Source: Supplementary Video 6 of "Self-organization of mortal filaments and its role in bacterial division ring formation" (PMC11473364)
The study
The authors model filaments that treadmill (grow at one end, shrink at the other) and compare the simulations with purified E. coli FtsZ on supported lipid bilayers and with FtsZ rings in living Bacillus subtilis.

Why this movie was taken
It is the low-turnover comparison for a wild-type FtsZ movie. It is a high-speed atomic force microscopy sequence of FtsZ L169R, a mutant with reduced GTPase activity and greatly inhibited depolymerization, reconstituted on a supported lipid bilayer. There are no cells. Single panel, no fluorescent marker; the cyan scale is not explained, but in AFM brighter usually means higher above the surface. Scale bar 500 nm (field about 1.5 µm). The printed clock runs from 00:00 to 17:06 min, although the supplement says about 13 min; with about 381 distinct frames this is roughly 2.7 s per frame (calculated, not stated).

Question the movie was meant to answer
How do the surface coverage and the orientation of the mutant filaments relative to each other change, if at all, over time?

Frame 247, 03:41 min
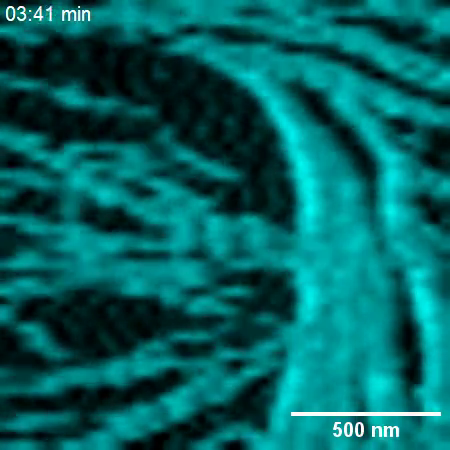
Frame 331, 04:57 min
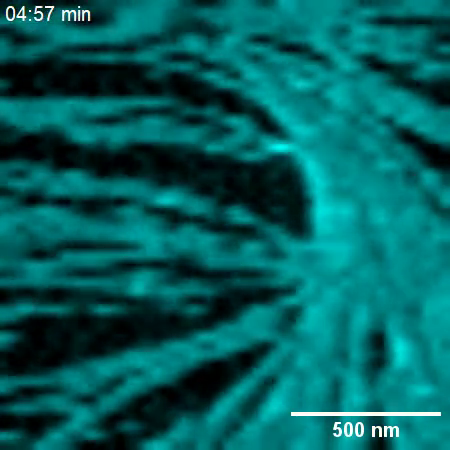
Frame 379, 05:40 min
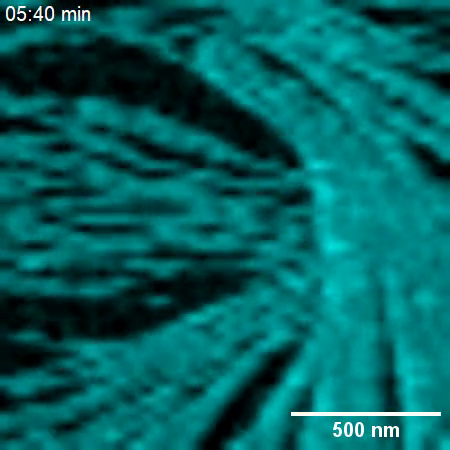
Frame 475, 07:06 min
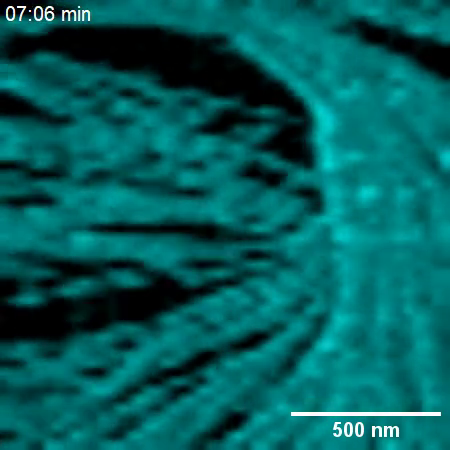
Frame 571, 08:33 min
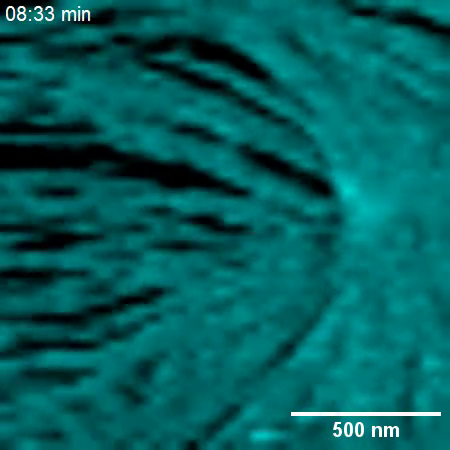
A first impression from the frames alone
The sheet adds filaments on one side of the trunk only, and its concave side stays bare for minutes. The frames show the packed sheet widening outward from the trunk to the field edge by about 05:00. The trunk's concave edge never thickens into the bare crescent beside it, although membrane and free edge are available there from about 03:41 to past 07:06. Strands seen in the crescent around 06:21 and 06:50 are gone by 07:06. The crescent finally fills with strands continuous with the left-hand mesh, not by visible advance of the trunk edge. Inference: straight, stiff filaments may zip poorly onto a concave edge because each inner neighbour must bend more tightly, so curvature may gate where coverage grows. Alternatives are filament polarity, weak membrane anchoring in the crescent, or slow image drift that makes the edge seem to retreat. The notes describe the crescent but not this one-sidedness.

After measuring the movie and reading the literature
Bare crescent persists, but growth is not one-sided
In one movie of bacterial division filaments on a membrane, a bare crescent lasts for minutes beside a bent bundle, but the bundle adds filaments on that inner side as well as on its outer side, so the crescent is no evidence that inner curvature blocks growth.

What cannot be settled comes first: there is one L169R movie with one bent trunk, so no general rule about curvature can be tested, and no scan-force control exists.

L169R filaments hardly depolymerise, so most of what settles stays. The first reader saw a bent trunk widen outward while membrane in its concave side stayed bare, and proposed that stiff filaments cannot zip onto a concave edge.

The crescent is real, lasting from about frame 229 to 505. Single strands inside it vanish between scans. One interval favours the reader: in frames 421-501 the concave edge did not advance and the sheet did not thicken. The convex edge did not advance beyond drift then either, moving 57 nm against a drift of 4-46 nm.

The one-sidedness fails. In frames 301-391 the concave edge entered the crescent by 37-90 nm in 4 of 4 clean upper rows, while row 150 moved the other way; lanes with seams lie along it. Within about 7 s near 06:03 a strip came off and those rows stepped back 70-117 nm. In frames 501-621 the sheet thickened on 13 of 13 neighbouring lines, median 357 to 523 nm, and the concave edge moved toward the crescent on 13 of 13. The convex edge also moved out, so both sides grew; drift uncertainty hides which grew more. A convex-side gap also stayed bare for over 3 min.

A simpler reading is a packing void. Outer lanes run near-parallel to the trunk and merge, whereas mesh strands meet it at a steep angle and stop. Winding of the filament direction near the apex is +1/2 in 33 of 63 loops and zero in 29, never negative; the largest loop gives +1/2 at 8 of 9 times. A +1/2 bend is thus likely but loosely placed. In the authors' arrested simulation small voids stay at fixed sites where lanes meet, though larger ones close. Fig. S15c shows more. That lane angle causes the crescent is inference.

The source paper states that low turnover leaves defects unresolved and shows this field in Fig. 2d; Fig. S16 covers wild type only. It does not measure edges by side. Wild-type Video 5 rearranges too much to act as a control.

The strip loss is one event; tapping by the tip could cause it.

Conclusion: the gap is real and ordinary for this system. One-sided addition did not hold in this movie, so the curvature gate has no support here, though a weak effect is not excluded.

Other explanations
1. Curvature gate, stiff filaments zip poorly onto a concave edge: about 12% as main cause. For: no concave advance in frames 421-501; one strip lost that looks straighter than its former edge (by eye). Against: two advances of the concave edge and a lasting convex-side gap. Needed test, growth against signed curvature in many bundles, cannot be run. A weak contribution is not excluded.
2. Drift only: about 5%. It accounts for most of the common outward shift in frames 421-501, but not for the advances, which go against it or show in drift-free thickness.
3. AFM tip sweeping weakly held strands out of the crescent: about 20% as contributor. Single-scan strands and bright streaks fit. No scan-force control.
4. Bad bilayer patch or weak anchoring: about 5%. The patch later fills.
5. Filament polarity: not visible here.

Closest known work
Nearest: PMC11473364 (source, opened). Same: low-turnover filaments keep nematic defects, and its simulations show voids. What is left as new: only the history of one void and its two edges, including one strip loss.
PMC6566678 (opened): AFM of covalently attached FtsZ on lipid; filaments grow until stopped by others, then side addition gives a dense layer. Same filling sequence; passages read say nothing of concave versus convex sides.
PMC2776577 (opened): FtsZ lattice model with curvature, flexibility and lateral attraction; no edge-side result in passages read.
PMC9894751 (opened): actin nematic with +1/2 and -1/2 defects; same geometry, different question.
PMC9098913 (opened): no match for L169R or AFM.
PMC7914567 (not opened, abstract): high-speed AFM of S. aureus FtsZ.
A search for concave-side bundle thickening returned nothing relevant.

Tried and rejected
Rigid drift correction: step sizes and image regions disagree, so drift is given only as a range. Thickness from nearest dark components: false zeros from mis-assigned components; replaced by line profiles. Thickness at frame 401 picks different outer gaps (437-600 nm). Of 13 lines, 1 changes by -300 nm in frames 421-501, probably a mis-assigned outer gap; medians are used. Threshold-dependent edge readings (ranges) not used; row 100 left out for that reason, row 70 for unstable readings. Duplicate check: none among kept frames. First drift script failed on an argument and was rerun.

